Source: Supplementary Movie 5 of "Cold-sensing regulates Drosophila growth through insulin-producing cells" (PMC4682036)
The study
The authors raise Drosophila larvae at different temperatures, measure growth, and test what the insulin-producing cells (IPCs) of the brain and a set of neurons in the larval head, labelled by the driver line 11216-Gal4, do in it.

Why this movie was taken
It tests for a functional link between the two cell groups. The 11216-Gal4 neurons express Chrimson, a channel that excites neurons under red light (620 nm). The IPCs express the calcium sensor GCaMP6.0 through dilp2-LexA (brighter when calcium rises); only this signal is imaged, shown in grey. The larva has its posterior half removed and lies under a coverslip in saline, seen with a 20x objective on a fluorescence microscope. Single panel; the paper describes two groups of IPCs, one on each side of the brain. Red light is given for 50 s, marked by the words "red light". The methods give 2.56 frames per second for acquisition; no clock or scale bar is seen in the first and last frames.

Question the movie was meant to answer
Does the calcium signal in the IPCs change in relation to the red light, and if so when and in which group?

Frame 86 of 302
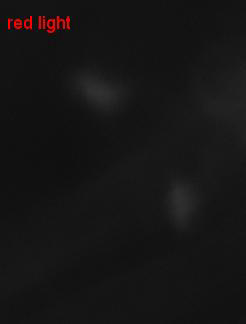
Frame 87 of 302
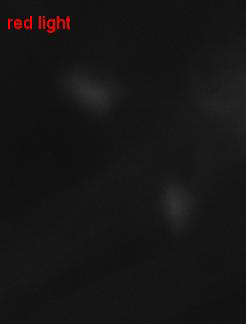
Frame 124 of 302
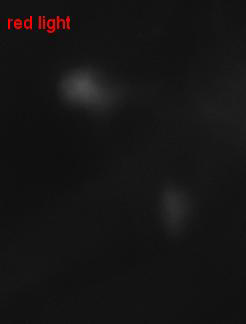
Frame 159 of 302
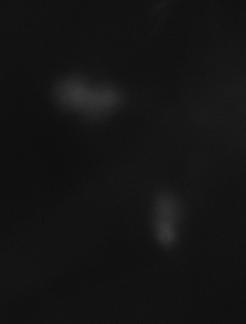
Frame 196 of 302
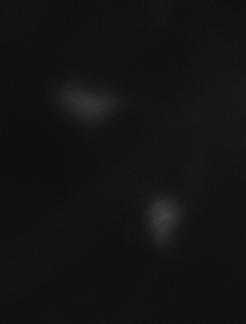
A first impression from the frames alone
The two groups run the same outer-then-inner sequence with a similar internal delay, the second group later. The first group brightens first at the end away from its partner (frames 109 to 134), then at its inner end (142, 151). The second group brightens first at its own outer tip (151, 159), then at its inner end (184, 193). Using the notes' times, the outer-to-inner delay is about 13 s in one group and 12 to 13 s in the other, with the second group about 17 s behind. Inference: each side may contain the same ordered set of IPC subtypes, differing in input or threshold and started at different times. If the two groups are mirror images across the midline, the order follows the medial-lateral axis. A later bout centred on the middle of the second group shows that the order is not kept for every bout.

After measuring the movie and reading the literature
Insulin cells fire outer-first on both sides
In one fly larva, both clusters of insulin-producing brain cells brightened strongly first near the end facing away from the other cluster and later further in, but the delays differ about twofold and the order was not seen in the one other larva that could be compared, so staggered firing of individual cells without a fixed order is most likely.

First, what cannot be tested: cells are not resolved, the larva was stimulated once, no reference colour was recorded and no other larva with this stimulus is available. So any fixed order or cause is inference.

What is seen is this. The insulin-producing cells form two clusters, one per side. In this larva they do not brighten as units. In 2 of 2 groups the first strong bout is in the outer part and the second further in. Group 1 rises at its outer end at frame 120 and at its inner end at 136; group 2 at its outer tip at 149 and in its middle-to-inner body at 180-182. Rises are 15-28 grey levels over about 1 level of noise, and unregistered differences show the same places. Each rises in about 2 s and, in 3 of 4 domains, halves in 7-8 s. At 120, 149 and 180 the group total rises, which speaks against tilt through focus; at 136 it is flat, so the argument there rests on an abrupt inner rise beside a smoothly falling outer signal.

The claimed shared timing fails. Matched delays are 6.2 s and about 12 s. They look similar only if group 1 is started at a small rise near frame 107, which is more central and coincides with movement. Group 2's second bout lies at 0.58 of its length, group 1's at 0.89, and later bouts keep no steady order.

Among the other movies, only the cold response could test the order: 0 of 2 groups is outer-first there, though a slight inner lead in one group depends on registration, and stimulus and driver differ. The no-Chrimson and warming movies show no bouts.

Two sides agree on a starting end half the time by chance. I favour staggered bouts of single cells or small subgroups without fixed order (about 75%, inferred). Even the tie to light is not shown by this movie alone: three visible frames precede the light, the first rise comes 36 s into it, and group 2 fires after it ends.

The paper reports asynchrony between sides and plots the repeated peaks in Fig. 4e, without dividing the groups. The nearest opened paper, PMC11893105, shows differing onsets and partial synchrony among adult IPCs and no link between functional cluster and soma location. What is left as new is within-group staggering in one larva, a new case of a known kind.

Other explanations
1. Ordered IPC subtypes outer-to-inner on each side (first reader), about 12%. For: 2 of 2 groups start outer. Against: unequal delays, later bouts, Movie 1; in adults functional clusters were not distinguishable by soma location.
2. Spread from cell to cell within a group, about 8%. For: successive patches. Against: group 1 jumps from 0.22 to 0.89, and kymographs show steps rather than a slope. No coupling test exists.
3. Tilt or movement through focus, about 5% for the four strong bouts. For: the brain drifts tens of pixels; at frame 136 the group 1 total stays flat; the bouts near 107 and 268 coincide with motion. Against: for 120, 149 and 180 the group total rises; at 136 the inner rise is abrupt while the outer signal falls smoothly; raw unregistered differences agree. A calcium-insensitive reference colour, the decisive test, was not recorded.
4. Spontaneous rather than light-evoked bouts: a separate question, cannot be excluded. Only frames 10-12 are visible before the light, the first rise is about 36 s after onset, and group 2 fires after light off. The paper's group average (n=7) supports a light effect in general.

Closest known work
Nearest: PMC11893105 (opened, passages; eLife 2025). Same: IPCs imaged singly during optogenetic activation of inputs; cells within a cluster differ in response, onset and duration, some synchronised and others not; at least three subgroups. Differs: adults and other inputs; clusters were not distinguishable by soma location. Left as new: within-group staggering in a larva in the 11216 experiment; no rule for its order.
PMC4682036 (source, opened): asynchrony between sides, whole-group traces only.
PMC8177888 (opened, keyword passages; larval neuroendocrine connectome): IPCs treated as a group in those passages.
PMC5055474 (opened, keyword search only; larval IPC calcium imaging): no match for asynchrony, oscillation or individual IPCs, which is not proof of absence.
PMC11778929 (not opened; abstract opening only): adult IPC recordings.

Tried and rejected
Whole-group brightening: rejected, domains rise separately.
Focus artefact: unlikely for the four strong bouts, not excluded for those near frames 107 and 268, and weaker evidence at 136 where the total is flat.
Control comparison: ratio test at most 1.05 in Movies 2 and 6 against 1.27-1.80 in the main movie. The halves were defined slightly differently (tracked mask in the controls, fixed registered halves in the main movie) and the control larvae moved less, so this does not settle the motion question.
Inner-first order in Movie 1 group 2: half-rise at 204-216 with group 1 registration and 210-218 after local background correction (the weak end point apart), but no clear order, 213-219, with group 2 registration. Not claimed. Movie 1 was decoded every second frame.
Four-step inward march in group 2: registered positions -24, 0, +6, +13 px support it, but unregistered 0.17, 0.58, 0.50, 0.75 do not. Not claimed.
Red-light bleed-through: no background step at label off.
Three-source fit: crosstalk, group 1 middle source falls to zero; rise and decay times in a check come from this fit and are approximate, onsets come from kymographs.

